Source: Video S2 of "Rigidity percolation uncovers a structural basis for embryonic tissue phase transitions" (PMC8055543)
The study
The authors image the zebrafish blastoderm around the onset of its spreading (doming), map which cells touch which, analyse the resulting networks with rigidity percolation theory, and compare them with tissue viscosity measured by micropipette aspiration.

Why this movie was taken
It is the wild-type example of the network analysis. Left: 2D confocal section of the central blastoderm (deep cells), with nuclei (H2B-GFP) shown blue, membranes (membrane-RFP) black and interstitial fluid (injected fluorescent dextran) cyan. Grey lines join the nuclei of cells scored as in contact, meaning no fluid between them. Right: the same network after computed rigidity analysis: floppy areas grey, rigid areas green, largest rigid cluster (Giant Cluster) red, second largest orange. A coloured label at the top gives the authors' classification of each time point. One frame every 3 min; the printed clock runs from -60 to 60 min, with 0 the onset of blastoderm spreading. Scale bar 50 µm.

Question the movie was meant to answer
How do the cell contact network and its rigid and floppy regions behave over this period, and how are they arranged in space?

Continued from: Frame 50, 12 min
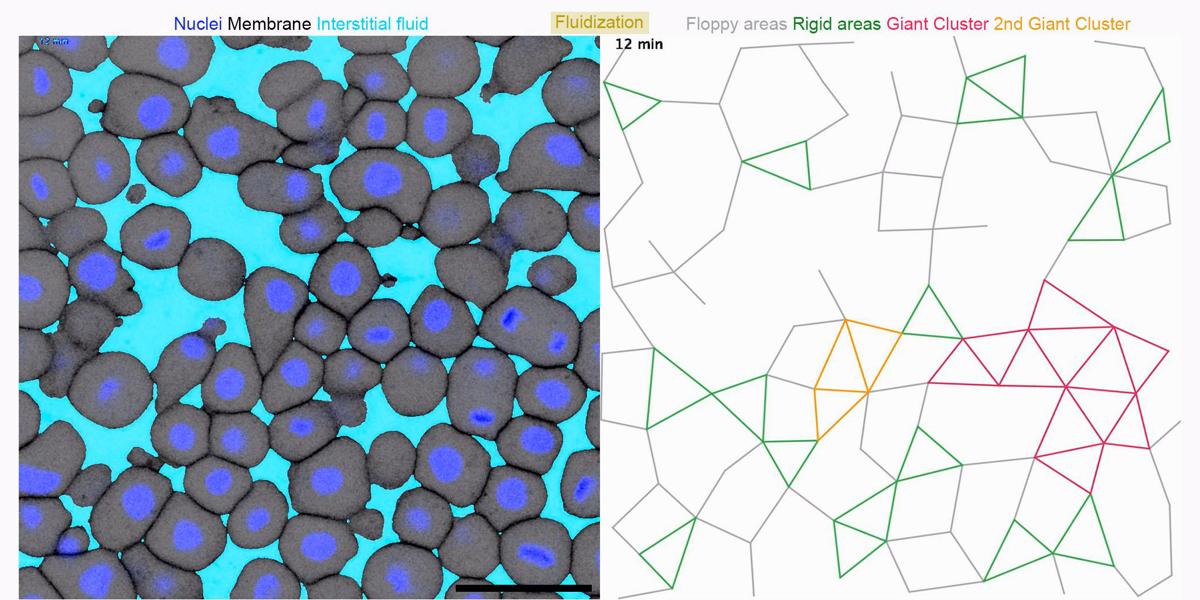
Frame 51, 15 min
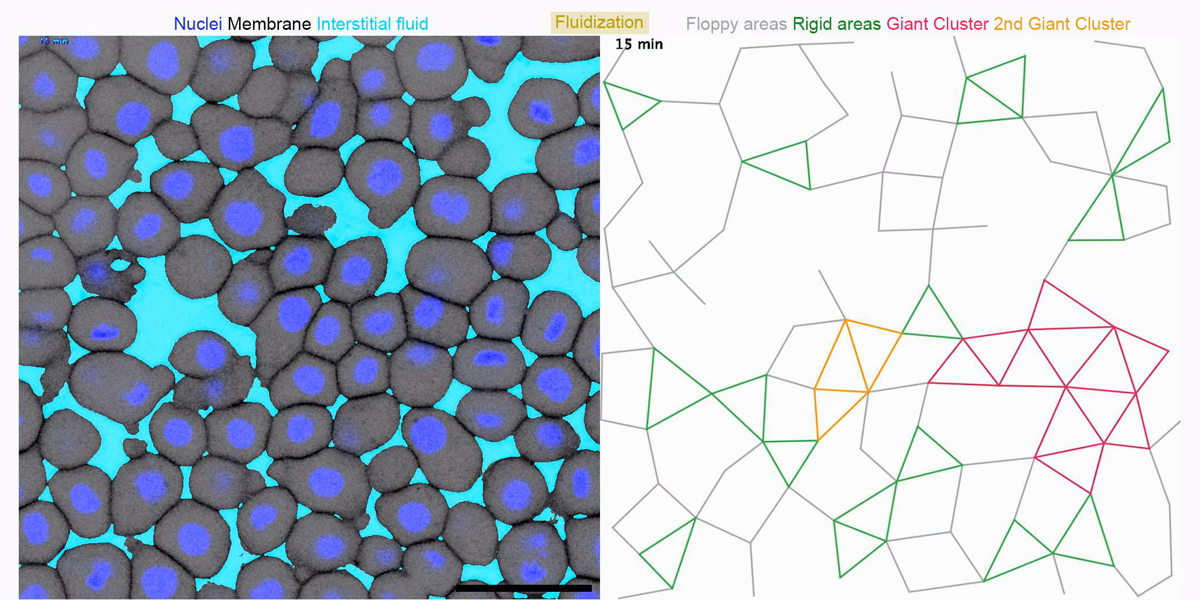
The deep cells regain contact over much of the section within one frame. Interstitial fluid falls from about 17% to 13%, mostly in the upper left, where the broad pool shrinks by nearly half. The small nucleated cell above the central group appears to have shifted down and now shares flattened interfaces with its neighbours, which helps narrow that pool. So much changes at once that shifts in depth probably contribute, but neighbour exchange on this scale also fits a fluidized tissue. A nearby broad, curved cell has become rounded with a tapered projection into fluid, perhaps a remaining attachment or protrusion. Near the upper right fluid does not recede, and it borders a rounded cell with condensed chromatin.

The two divisions inside the mapped Giant Cluster are completed without those cells dispersing. Each anaphase cell of 12 min is replaced by two probable daughters with compact chromatin bars, side by side in the upper pair and stacked in the lower. Small fluid pockets border the lower pair, but all four still touch neighbours. Division in a crowded region therefore rearranges contacts without necessarily scattering the cells.

The map still dates from 9 min, so whether the contacts regained restore rigidity, or the cluster itself survives, is untested.

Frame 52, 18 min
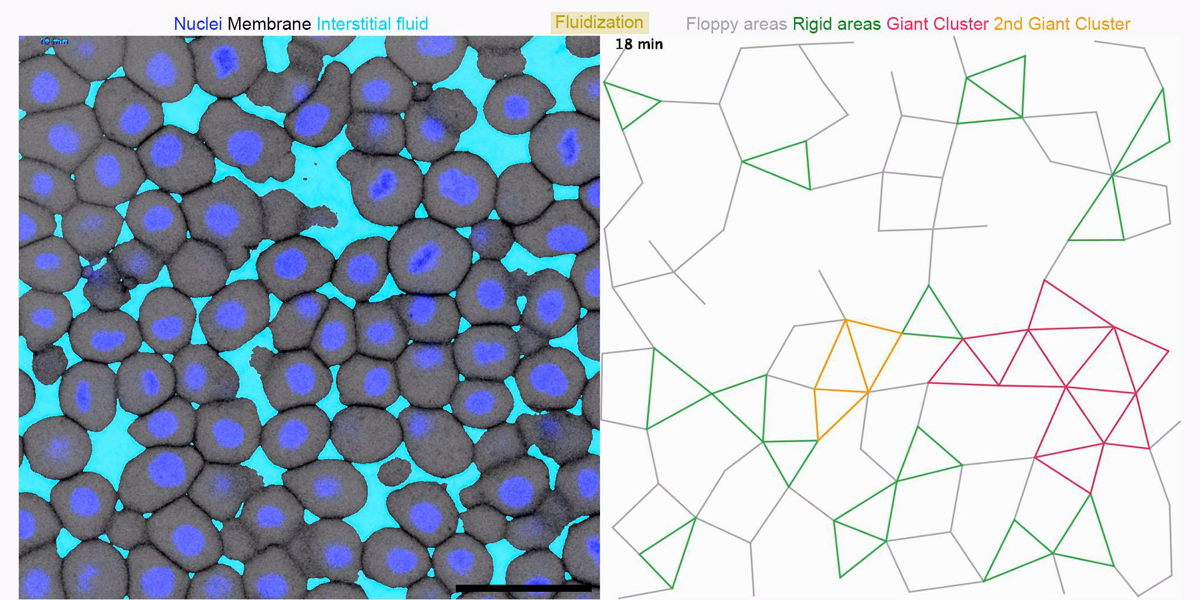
The deep cells keep exchanging neighbours, closing one gap while loosening another. The large left-hand pool largely fills by 18 min as the cell left of the central group, whose nucleus was faint, shifts into it and shows a clearer nucleus; an in-plane move and a depth shift probably both contribute. The central group, tightly packed at 15 min, now has wider fluid at its corners, and its lower-left cell borders a channel with a blunt protrusion. Most of these cells are in interphase, so mitotic rounding alone cannot explain the loosening.

Division also continues. Beside the upper pool, the cell with a tapered projection has rounded up with condensed chromatin, losing the projection. A neighbour below has a metaphase-like plate yet presses against cells around it, again showing that mitosis need not detach a cell. The four probable daughters in the former Giant Cluster have rounder, interphase-like nuclei, with fluid pockets still between them, so full re-adhesion lags behind nuclear reformation there. The map still dates from 9 min.

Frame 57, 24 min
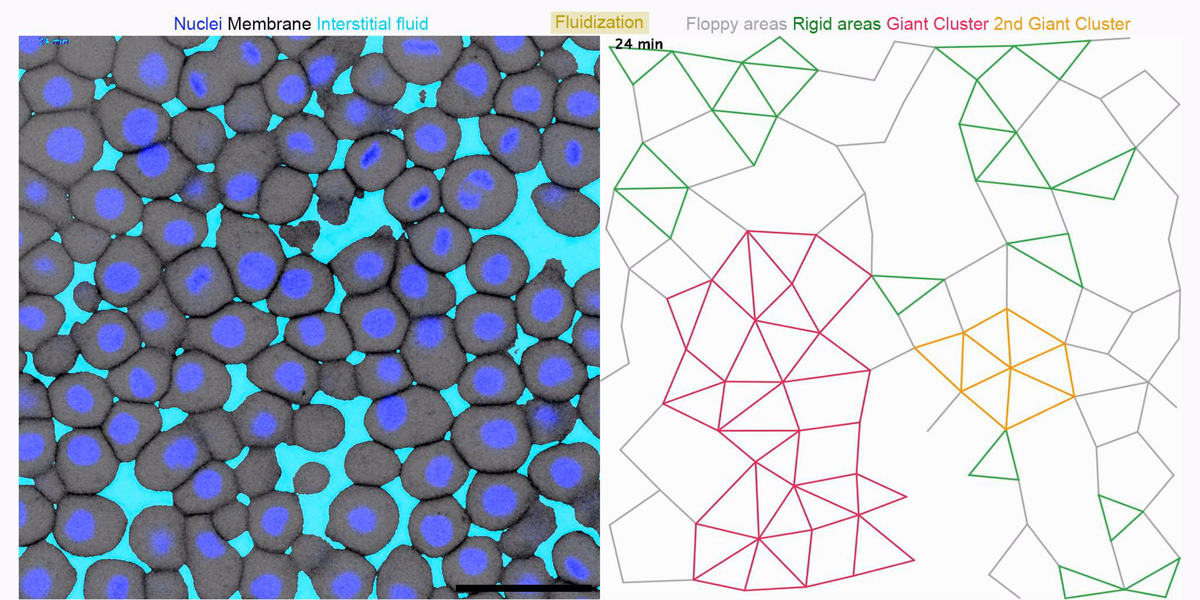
The deep cells rebuild rigidity in part, but in a different place. In the network recomputed at 21 min, cells away from the edge average about 4.1 contacts, up from 3.6 at 9 min, and the Giant Cluster takes in about a quarter of scored cells instead of one in seven. It now runs from the centre-left to the lower edge, where cells are mostly in interphase and pressed together along flattened interfaces. Contacts there have probably recovered as adhesion rebuilt after division. The tissue is not rigid as a whole: this cluster and a compact second one, joined through floppy links and small rigid patches, leave the right side in floppy loops, and the label stays "Fluidization".

The Giant Cluster mapped on the right at 9 min did not survive intact. The compact second cluster covers part of its ground, but the area of the recent divisions is now largely floppy, although those cells stayed together. Staying in touch is thus not enough to stay rigid.

Division continues beside the upper pool. One metaphase cell of 18 min is in anaphase by 21 min and gives two touching daughters with parallel chromatin bars by 24 min, while its neighbour enters anaphase about one frame later. Fluid persists around them, consistent with mitosis locally limiting contact.

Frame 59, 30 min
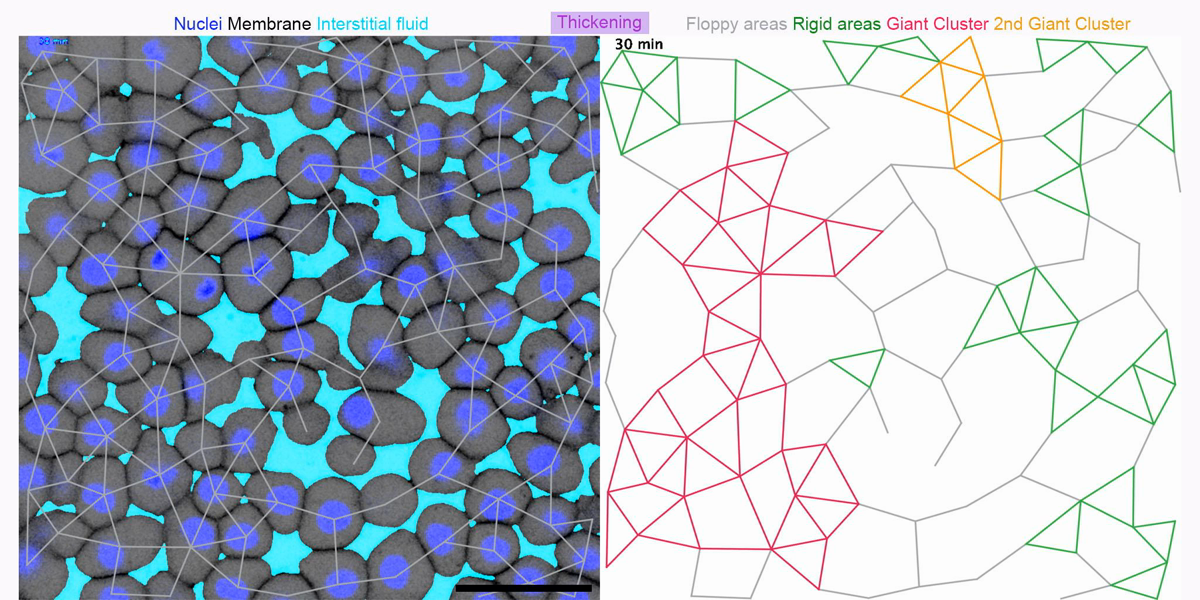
The deep cells keep patchy rigidity but redistribute it, and the authors' label changes to "Thickening". A single section cannot show thickness, and the recomputed network remains fragmented, so the new phase begins without tissue-wide rigidity. The Giant Cluster keeps a similar extent but shifts into a band along the left side. Around the central pool, which widens from 24 min, cells become floppy chains and two small profiles hang by single links. The former second cluster breaks up; a new one forms near the upper middle, where earlier mitoses have given way to interphase-like nuclei and more contacts, consistent with re-adhesion after division.

Mitosis remains compatible with strong connectivity: the cell with condensed chromatin at 24 min reaches metaphase by 27 min and anaphase by 30 min, yet is a highly connected node of the Giant Cluster. Its neighbour now condenses its chromatin, and fluid opens below the pair within one frame. Rounding probably contributes to that gap, though interphase cells have also shifted around it.

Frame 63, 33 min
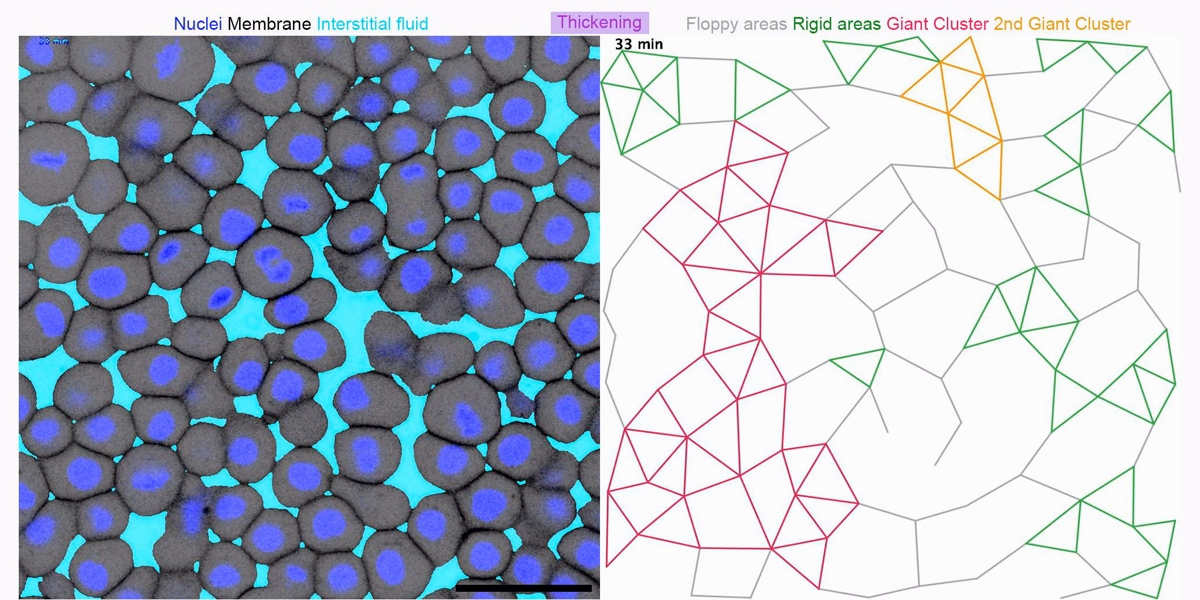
The deep cells of the Giant Cluster divide and loosen at one of its best-connected points, while cells farther down regain contact. The anaphase cell of 30 min, a hub with many scored contacts, is replaced by two probable daughters with compact chromatin bars. They stay close together, but fluid now borders much of each, so cleavage divides the hub's contacts between two smaller, rounder cells. Their neighbour's chromatin has become paired lobes, probably prometaphase or early anaphase. A highly connected cell lower in the cluster has rounded up with a metaphase-like plate yet still presses against neighbours, and other scattered cells condense chromatin.

The two small profiles left hanging in fluid at 30 min probably become better supported: one now touches cells above and below, and a nucleated cell sits where the other was, perhaps the same cell shifted in depth. That pool narrows while fluid opens as a channel above it. The map still dates from 30 min, so the net effect on rigidity is untested.

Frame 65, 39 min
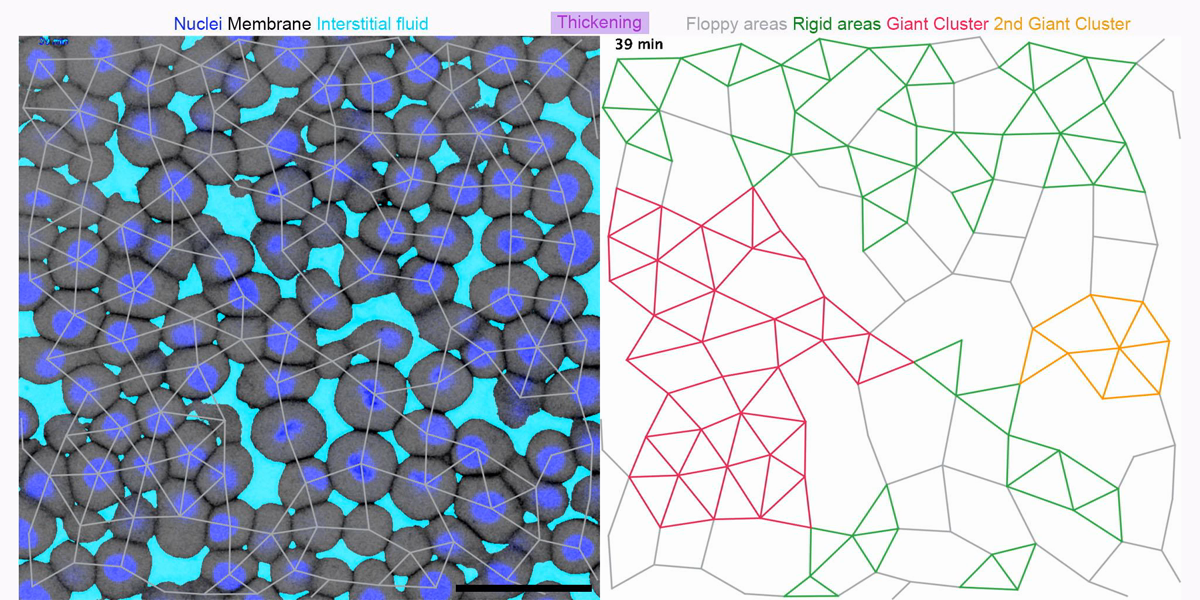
The deep cells regain rigidity over much of the section, although it stays patchy. The network recomputed at 39 min answers the question left at 33 min: the Giant Cluster survives those divisions on the left, now with an arm toward the centre. It still holds only about a quarter of scored cells, but floppy links drop to a quarter and cells away from the edge average about 4.2 contacts, up from 3.8 at 30 min. Rigid triangles that were scattered islands along the top form a broader band, and a compact second cluster appears on the right. In the lower left, where a well-connected cell was in metaphase at 33 min, cells now have interphase-like nuclei and dense mutual contacts, probably because daughters re-adhere quickly in crowded surroundings.

The central pool narrows as a curved cell touches a small profile beside the left-hand group, helping to bridge the gap.

Weak regions persist below it, where three large rounded cells carry condensed chromatin. One has only two scored contacts, so rounding probably limits contact there. A second has four, yet all are floppy links because they form open loops rather than triangles. The third has five and belongs to rigid triangles, so mitosis alone does not set rigidity, and neither does one cell's contact count.

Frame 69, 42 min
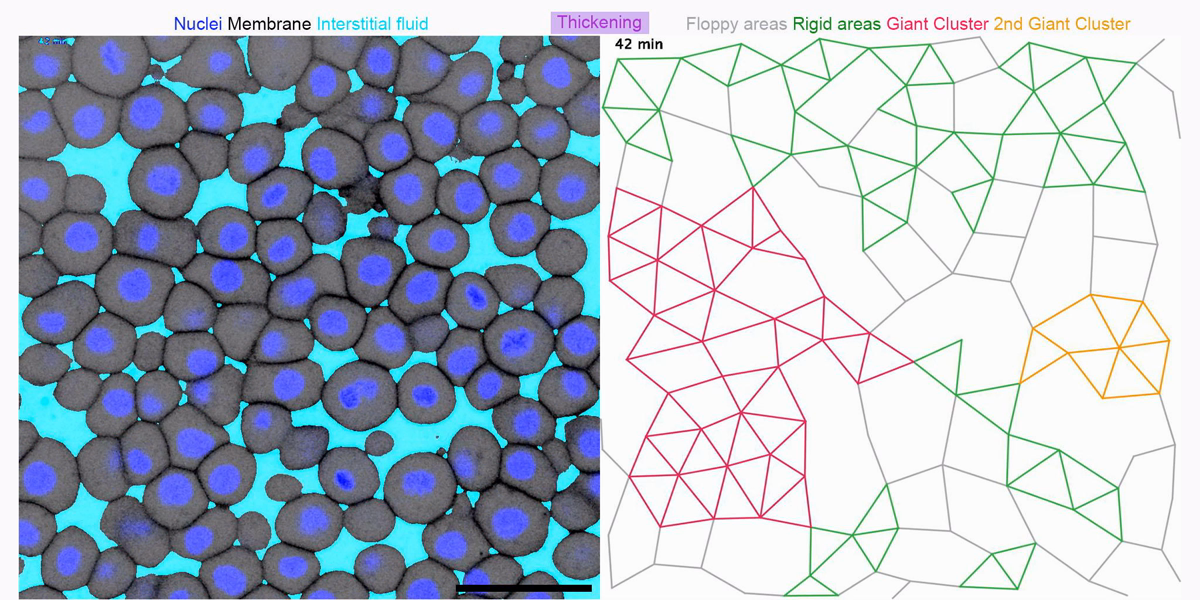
The deep cells keep rearranging, and fluid opens across regions mapped as rigid at 39 min, raising it modestly from about 12% to 13% of the section. Along the upper left and upper middle, many cells that had shared interfaces now have rounded borders on broad, connected pools, while the upper right changes little. Most of these cells have interphase-like nuclei, so mitotic rounding alone does not explain the loosening. Contacts are regained around the former central pool: the curved cell is no longer visible, and nucleated cells with flattened interfaces fill much of that space. Since so many profiles changed at once, a shift in depth probably contributes.

Division now reaches the second cluster. Its hub, with a round nucleus at 39 min, probably corresponds to the large cell now carrying irregular condensed chromatin, yet it still presses against several neighbours. Below the former pool, mitotic cells with bilobed or plate-like chromatin border a widened channel. The lower-left Giant Cluster region stays comparatively packed.

The map still dates from 39 min, so the mechanical effect is untested.

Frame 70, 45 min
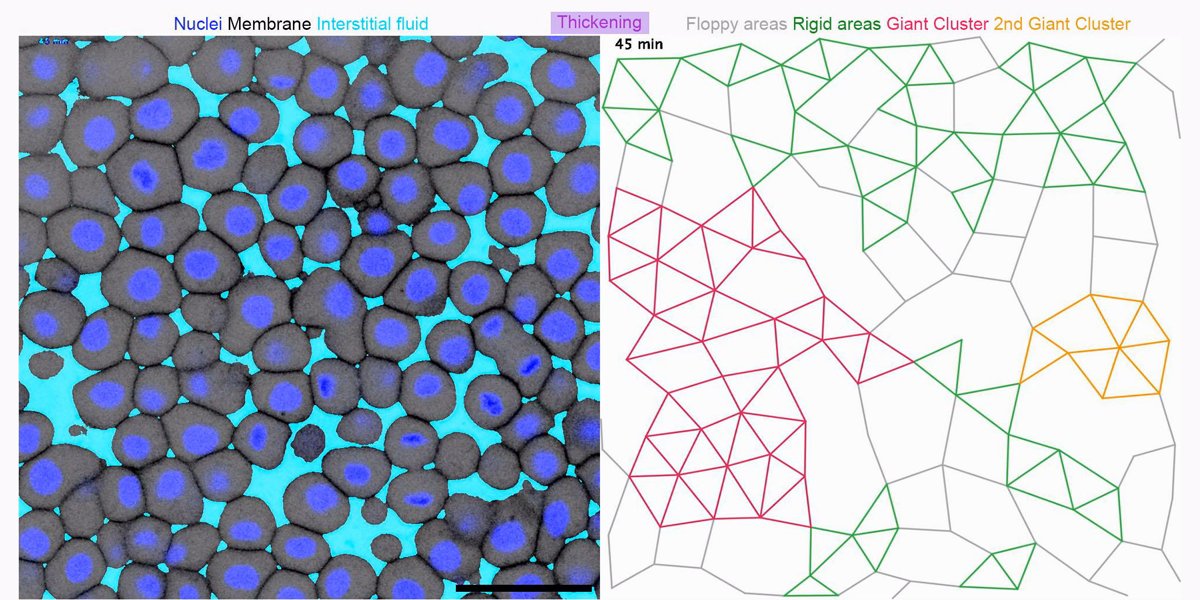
The deep cells regain contact in the upper left while a cluster of divisions keeps the lower centre loose. The rounded upper-left cell that bordered open fluid at 42 min probably corresponds to the large cell now carrying irregular condensed chromatin; it presses against several neighbours, including a second cell condensing its chromatin, and the pools beside it shrink. Entry into mitosis can therefore coincide with contact gain, and the loosening I described there was short-lived, or partly a depth shift.

The hub of the mapped second cluster has entered anaphase, elongating with two separated chromatin masses. It keeps some neighbours, but fluid borders parts of it, so its contacts are about to be shared between two daughters.

In the lower centre, where mitotic cells stood at 42 min, several smaller cells carry compact chromatin bars and are probably new daughters, though pairing them is uncertain. Connected fluid surrounds many of them, consistent with incomplete re-adhesion after cleavage. The map still dates from 39 min, so the balance of gained and lost rigidity is untested.

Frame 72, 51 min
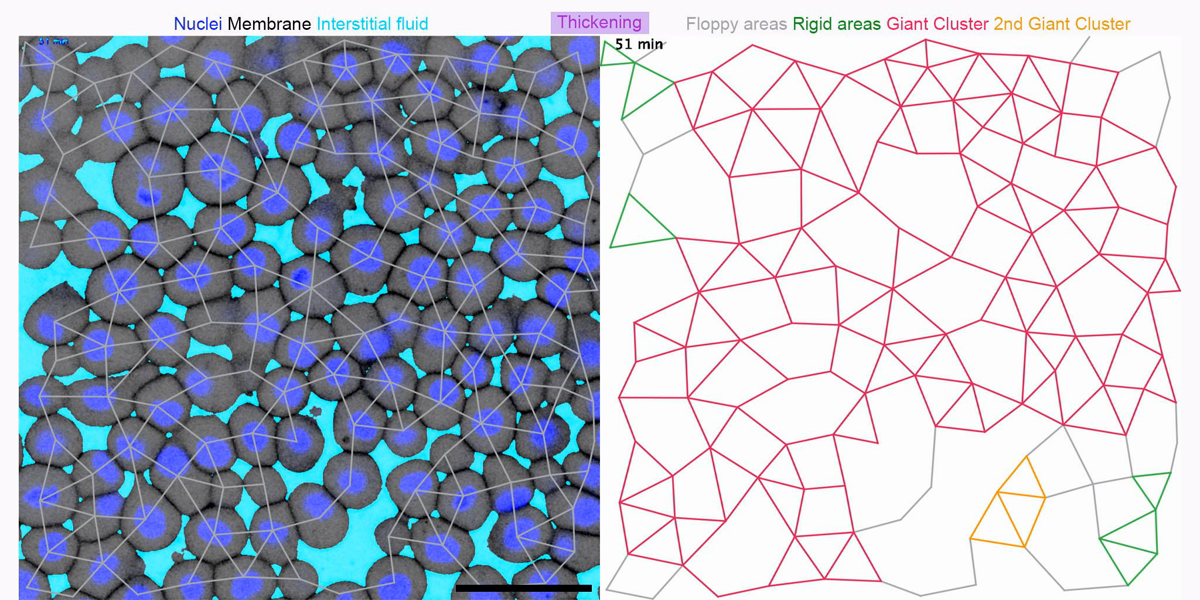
The deep cells regain rigidity across most of the section, settling the balance left open at 45 min. The network recomputed at 51 min joins the former islands into one Giant Cluster with nearly four-fifths of scored cells, up from about a quarter, although the label stays "Thickening". Yet cells away from the edge still average about 4.3 contacts, much as at 39 min. The tissue was probably sitting near its threshold, so that a few well-placed contacts between islands were enough to lock them together, as percolation predicts. Because the preceding map dates from 39 min, this recovery is timed only to within twelve minutes.

Re-adhesion after division may have supplied some of those links. The second cluster's anaphase hub yields two probable daughters by 48 min. There and in the lower centre, compact chromatin bars give way to round nuclei, and by 51 min many cells share flattened interfaces and several scored contacts.

Rigidity also tolerates mitosis: two upper-left cells reach metaphase by 48 min and are probably in anaphase by 51 min, yet remain Giant Cluster nodes with three and five contacts.

Recovery is incomplete toward the lower right, where interphase-like cells around a persistent pool form floppy chains beside a small second cluster.

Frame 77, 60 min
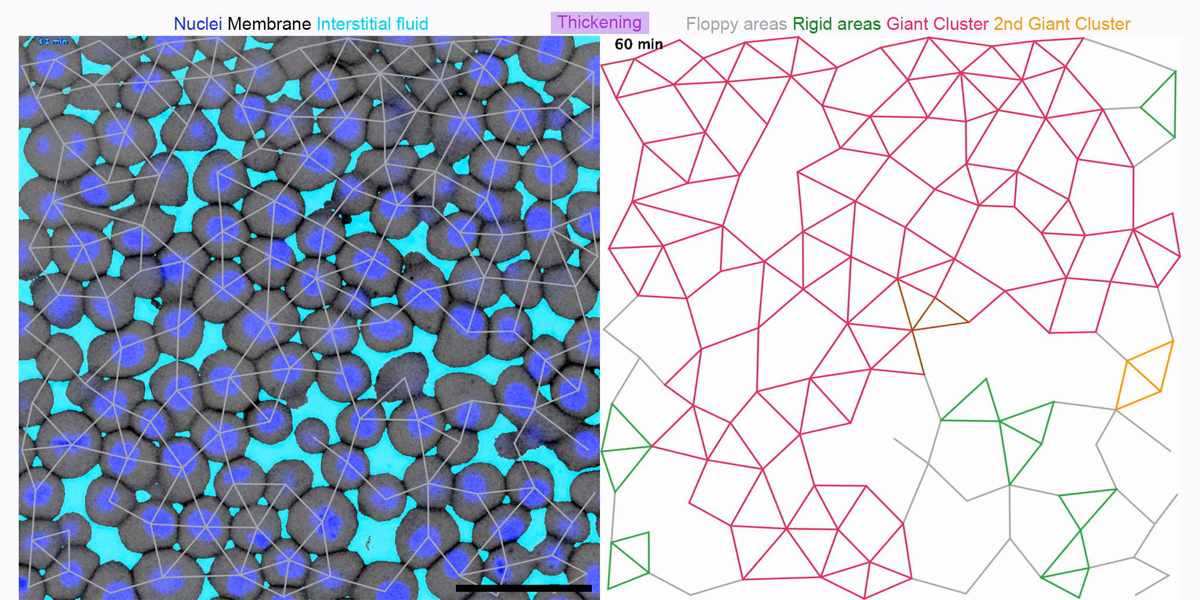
The deep cells keep most of the rigidity they had regained, but its boundary shifts again. In the network recomputed at 60 min, the Giant Cluster takes in upper-left cells that were separate rigid islands at 51 min. It still runs through the centre-left to the lower edge, but the lower-right weakness has spread upward: cells mapped as rigid there now form floppy chains and small islands around broad fluid pools. Most of the widening follows 54 min. Many bordering cells look interphase-like, so weak adhesion or local crowding differences, with some depth shift, probably matter more than rounding.

Division continues. The upper-left anaphase cell of 51 min gives two probable daughters by 54 min, with nuclei at opposite ends. At 60 min a metaphase-like cell links the Giant Cluster to a small rigid patch through several contacts, so mitosis still need not cut a cell loose.

The label stays "Thickening": over the movie, rigidity collapses near spreading onset and largely recovers, but unevenly.

